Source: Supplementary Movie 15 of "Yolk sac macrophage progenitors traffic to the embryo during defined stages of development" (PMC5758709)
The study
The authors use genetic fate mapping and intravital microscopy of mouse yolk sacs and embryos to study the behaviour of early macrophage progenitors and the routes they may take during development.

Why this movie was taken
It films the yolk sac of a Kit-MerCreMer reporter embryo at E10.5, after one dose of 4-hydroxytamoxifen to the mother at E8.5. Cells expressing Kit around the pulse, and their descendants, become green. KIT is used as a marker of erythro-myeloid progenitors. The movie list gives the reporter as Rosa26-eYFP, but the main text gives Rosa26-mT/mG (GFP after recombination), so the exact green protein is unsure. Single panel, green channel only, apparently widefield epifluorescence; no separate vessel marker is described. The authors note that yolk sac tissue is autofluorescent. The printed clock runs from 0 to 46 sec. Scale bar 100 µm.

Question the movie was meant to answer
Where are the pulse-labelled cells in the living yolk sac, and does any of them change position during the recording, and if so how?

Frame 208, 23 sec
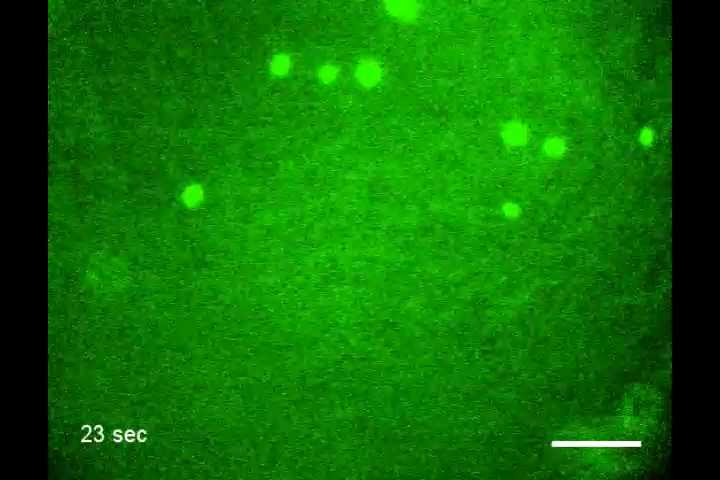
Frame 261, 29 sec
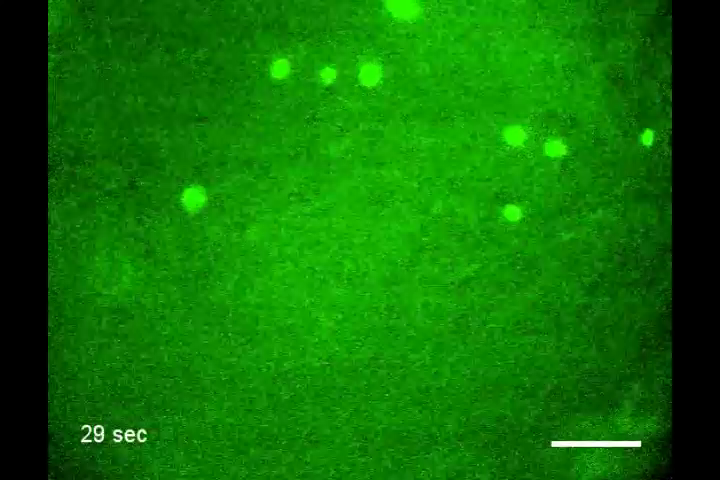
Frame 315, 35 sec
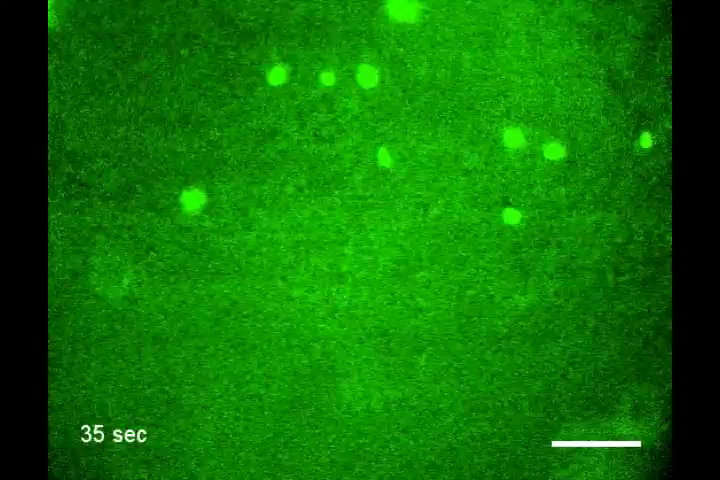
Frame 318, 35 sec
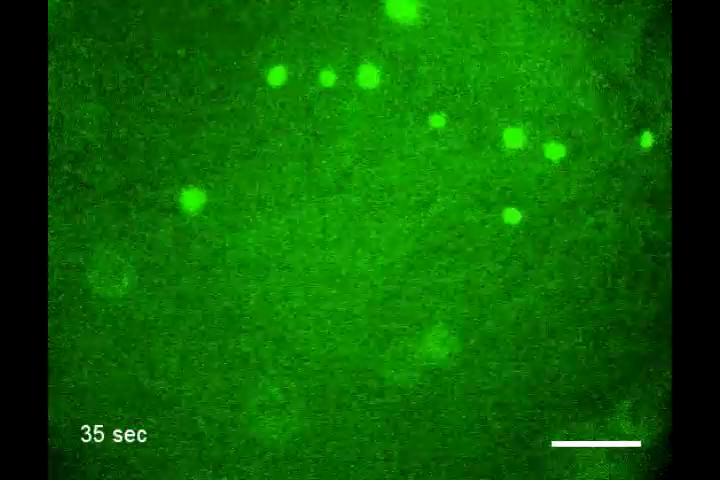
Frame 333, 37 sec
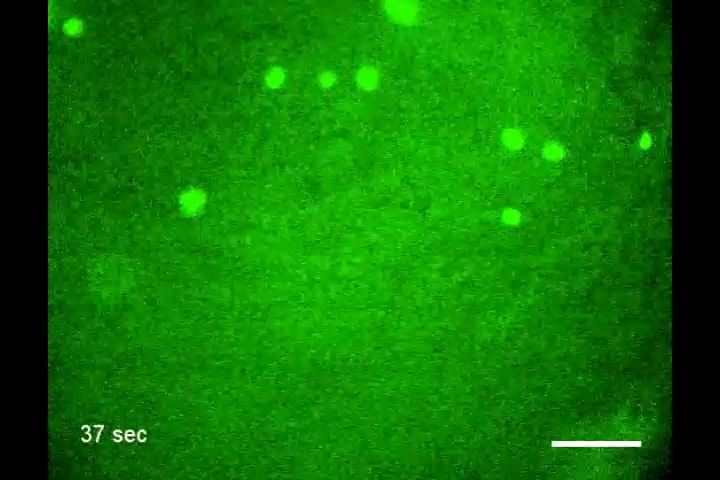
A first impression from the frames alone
One 'stationary' cell slips relative to all its neighbours, and lies elongated roughly along its direction of slip. Seen: the other eight cells keep nearly constant spacing. This cell ends about 12-13 µm left of and below its starting place relative to the row, mostly between about 23 and 36 sec, then stays. In the later, sharper views it is an oblique oval whose long axis lies roughly along the slip. Its middle and right row neighbours keep their mutual spacing, which weakens simple tissue stretch. Inference: about 1 µm/s is fast for macrophage crawling and slow for free flow, so halting wall-rolling, creeping on endothelium, or a loosely held cell nudged by flow are all open. This could be an intermediate state between lodged and circulating cells. Focus also changes over this period and may shift the apparent centre.

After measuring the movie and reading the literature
One parked yolk-sac cell slips, then nearly stops
In one film of a living mouse yolk sac, one of eight measurable labelled cells that looked parked slid about 8 µm, mostly in six seconds, while the other seven and the nearby tissue stayed almost still; why it moved is not known.

The cause of this movement cannot be tested in this film: no vessel wall, flow or adhesion marker is shown. What can be tested is whether one parked-looking cell moves, and it does.

Nine green cells appear parked while others pass in the blood. Eight can be measured. Once focus had become steady, the left cell of the row moved 7.7 µm; the other seven moved 0.1-1.3 µm. Its largest six-second shift was 6.2 µm, against at most 1.8 for the others. The burst ran at about 1.2 µm/s from 30 to 36 s, then slowed to 0.17 µm/s. Tissue texture beside the cell did not follow it, although the same test recovered the known drift in unregistered images.

Two parts of the original note are weaker. The whole path is about 13 µm, but the first 5 µm came while focus was changing, when another cell shifted 3.9 µm and two more over 2 µm. Those early microns may not be special to this cell. The elongation is slight, and two neighbours are as oval or more so.

I opened four other films. None showed a confirmed park-slip-park sequence. In Movie 13 one of 61 tracked cells, already moving at about 5 µm/s, slowed and settled beside two parked cells. In Movie 1 a parked cell leaves. These are related, not repeats.

The leading reading, at about 50%, is a weakly held cell that slips and is caught again. The burst is faster than quoted crawling of patrolling monocytes, and the paper reports rolling and re-adhesion in related cells. Against it, reported rolling is some 20 times faster, and the nearest visible cells moved in a different direction, and later. Both cell edges advanced together, which fits carrying or gliding equally. Active movement (25%) and deformation of an unseen layer (20%) remain open. Dim or unlabelled cells striking it cannot be excluded, because a lower-threshold search returned mostly noise.

The source paper plots only counts and non-adhering velocity for KIT-lineage cells (Fig 7), and rolling for CX3CR1+ and CSF1R+ cells (Figs 1 and 5). I found no mention of this event. What is left as new is a single slow slip by one of eight cells. Surgery alone can cause some rolling and adhesion in fetal vessels, so its meaning is modest.

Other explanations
1. Active amoeboid movement, about 25%. For: near-aligned oval; direction not matching visible flow. Against: brief burst, fast for quoted crawling; no protrusion resolved at this optical quality.

2. Local deformation of a vessel or layer at another depth, about 20%. For: S shifted 3.9 µm and W and E over 2 µm before 30 s, so relative shifts of several µm occur; widefield texture may lie at another depth. Against: in the focus-flat period the other seven moved no more than 1.3 µm while L moved 7.7; texture near L stayed put.

3. Focus or centroid artefact: under 3% for the burst (flat focus), but it may contribute to the first 5 µm.

4. Collision, about 2%. No bright labelled cell was detected within about 100 px during 30-36 s. A lower threshold gave scattered noise-like detections, including a large faint one about 60 µm away at 33.7 s, so dim or unlabelled cells are not excluded.

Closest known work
Nearest: PMC5758709 (source, opened). Same tissue and stage; rolling and temporary re-adhesion in CX3CR1+ cells, rolling in CSF1R+ cells. What is left as new: one KIT-lineage cell slipping about 8 µm at about 1 µm/s and nearly stopping.

PMC7858264 (fetal intravital guide, opened in part): rolling, adhesion and crawling of labelled neutrophils seen in yolk-sac vessels; surgery alone causes some rolling and adhesion. Differs: neutrophils, method guide.

PMC5742122 (patrolling monocyte review, opened in part): crawling at 9-36 µm/min, with or against flow; warns that slow rolling and motion artefacts mimic crawling. Differs: adult monocytes.

PMC3713423 (leukocyte recruitment in yolk-sac vessels): known from a reference list; could not be opened, so it may describe similar slow motion.

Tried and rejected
Focus as cause of the burst: rejected; as part of the early creep: not rejected. Tissue carry in the visible layer: rejected, with raw-image drift as positive control. Rotation or scaling of the whole field: rejected. Bright-cell collision: not found. Dim-cell search: uninformative. Elongation as a sign of crawling: rejected as evidence, because two neighbours are as oval. Earlier claim that Movie 13 is a clear repeat: withdrawn, since that cell was already moving at the start. Automatic tracks in Movies 2 and 11: not used.

